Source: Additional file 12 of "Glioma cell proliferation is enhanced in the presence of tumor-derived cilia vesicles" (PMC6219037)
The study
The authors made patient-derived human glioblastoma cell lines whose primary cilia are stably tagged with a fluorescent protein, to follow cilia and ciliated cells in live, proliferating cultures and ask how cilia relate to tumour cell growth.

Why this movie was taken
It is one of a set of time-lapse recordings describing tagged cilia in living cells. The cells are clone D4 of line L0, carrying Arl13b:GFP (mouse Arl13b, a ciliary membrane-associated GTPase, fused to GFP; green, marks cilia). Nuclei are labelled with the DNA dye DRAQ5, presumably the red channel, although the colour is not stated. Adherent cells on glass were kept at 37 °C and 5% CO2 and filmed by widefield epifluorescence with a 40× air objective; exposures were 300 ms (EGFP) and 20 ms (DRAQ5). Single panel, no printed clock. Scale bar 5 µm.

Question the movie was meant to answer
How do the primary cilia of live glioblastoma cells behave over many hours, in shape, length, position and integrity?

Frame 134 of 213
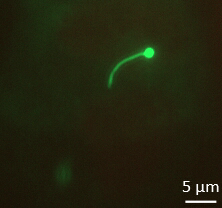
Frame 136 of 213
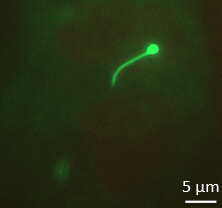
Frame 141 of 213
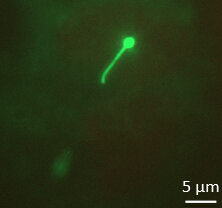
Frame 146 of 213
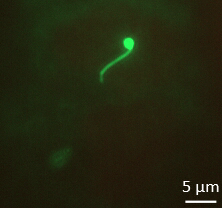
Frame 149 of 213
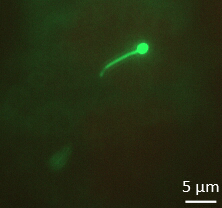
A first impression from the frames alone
A base-to-tip front converts the shaft from bright to dim before the tip is lost. Seen: the basal 1-1.5 µm dims first. The dim-bright boundary then moves distally, leaving a thin, continuous dim shaft, and reaches the bulb by about frame 165, while the remaining bright stretch seems to keep its brightness as it shortens (frames 149, 152, 158, 164). Inference: one reading is tipward sweep of Arl13b or failed retrieval. Another is that the axoneme is released or severed near its base and slides into the bulb, with the bright-dim step marking its trailing end and a narrower membrane tube left behind. In that case the front marks the axoneme end rather than protein loss. Either would be an early step toward losing the tip, about 30 frames before a gap opens. Focus is a partial confound, since an earlier dim spell ended abruptly at frame 121.

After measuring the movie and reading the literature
A brightness boundary slides along a tumour-cell cilium
In one live brain-tumour cell whose cilium is made to glow, a sharp border between a dim base and a bright outer part moved toward the swollen tip well before the tip broke off, but a similar border had appeared twice before in the same cilium without any loss.

One cilium carries this finding: a thin shaft ending in a very bright bulb. From about frame 146 its basal 1.4 µm is clearly dimmer than the rest, and the border moves toward the bulb: 2.7 µm at frame 150, a pause until about 159, then 3.9 µm at 165. It is a step, not a gradient. The bright side nearly keeps its brightness as it shortens, and both sides have the same apparent width, so the dim part is unlikely to be simply out of focus. The observation stands.

The tests that would explain it could not be run: there is no axoneme or second membrane marker, no z-stack, and the bulb is saturated. Whether bright shaft enters the bulb is unresolved. The bulb's clipped area rises about 23%, but its halo is flat and its extrapolated signal shows no clear gain.

Two corrections matter. First, the moving border accounts for about 15 of the 35 px of bright shaft lost. The rest goes as the visible shaft shortens between frames 153 and 157, while the border is paused. Second, a dim base is not specific to tip loss. It appears three times in this cilium, and only the third spell precedes loss; the second refills between frames 120 and 121. The earlier spells show no significant sweep. In Additional file 4, another cilium of the same clone has a border that wanders for about 97 frames without losing its bright end. Additional files 10, 11 and 13 show tip release with no front in the frames sampled. The gap here appears at frame 194, so front-then-loss is one event.

I favour two domains, a thin basal shaft and an Arl13b- or membrane-rich distal sleeve, at about 50%. In worms, ciliary ARL-13 remixes in about two minutes, so a lasting step suggests a real difference in membrane shape or binding. The severed-axoneme reading is weakened, not excluded: earlier dimming reversed, a straight dim stub remains, and in one fixed cilium of this clone the dim shaft holds acetylated tubulin. The continuing fading of the dim part fits neither idea neatly.

The paper reports only the final vesicle release. The nearest work opened describes a bounded Arl13b compartment in worm and some mammalian cilia; a moving, reversing border in two live cilia is what remains new after seven searches. Forced Arl13b expression alters cilium length and tip transport, so this may belong to the tagged clone and not to cilia in general.

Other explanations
1. Axoneme released near its base and sliding into the bulb, leaving a narrow membrane tube (first reader), about 20%. For: step, 2.7-fold ratio, bright length lost, clipped bulb area up. Equal FWHM does not speak against it, since both are blur-limited. Against: 2 earlier dim spells reversed, one within a frame; dim straight stub after separation; tubulin in the dim shaft of 1 fixed D4 cilium. Needs a live axoneme marker; not run.
2. Tipward sweep of Arl13b or failed retrieval, about 15%. For: dim zone keeps fading; ARL13B overexpression alters retrograde-transport markers in the same group's glioma cells. Against: a pure flux should give a graded profile (inference); the remaining bright part does not brighten.
3. Focus or tilt, about 10%. For: widefield, single plane, abrupt refill at 121. Against: equal FWHM, trend over about 20 frames, second cilium's brightness 35-44 with no matching trend. The z-stack that would settle it does not exist. Tilt may contribute to the earlier spells and to Additional file 4.
4. Bleaching or display scaling, under 5%: bright stretch and background steady.
5. Front as a step toward tip loss: order seen in 1 event; 2 of 3 spells in this cilium and the Additional file 4 border had no such outcome, and no front was seen before loss in Additional files 10, 11, 13. Not supported as a cause or as a specific precursor.

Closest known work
Nearest opened: PMC3854969 (Cevik 2013; passages): a bounded Arl13b ciliary subcompartment in worms and some mammalian cilia, with FRAP. Same: an Arl13b border along the cilium. Differs: there the bright zone is proximal and changes over development; here it is distal and moves within frames. Left as new: the movement and reversal of a border in a live mammalian cilium, in 2 cilia.
PMC6219037 (source; opened): tip excision reported, border not.
PMC6699714 (Mirvis 2019; passages): live whole-cilium shedding; says it is unclear whether released tips contain axoneme.
PMC10571910 (2023; passages): ARL13B:GFP glioma cilia elongate and accumulate SMO/GLI2 at tips; no border in passages read.
PMC4518615 (opened, abstract): Arl13b-GFP lengthens cilia and lowers tubulin acetylation.
PMC11724091 (abstract only): CDC42-actin ciliary ectocytosis.

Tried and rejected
Dim-zone length against shaft length before frame 143: no relation (rho 0.05, n = 132), although the kymograph suggests one by eye. Front position against time in the two earlier spells: no significant trend (frames 9-37 rho 0.11; 101-120 rho 0.41, p = 0.13), so those are dim spells, not demonstrated sweeping fronts. Bulb gain: halo flat, flux unresolved. Bright-side FWHM in the second spell is noisy (4.47±1.60 px). Step fits in 138-145 and 147 often locked onto the bulb flank or failed. Tracer fails after 193; stub segmentation unreliable when bulb glare joins it. Not run: kymographs of Additional files 10, 11, 13; tracing of the other cilia in Additional file 4.

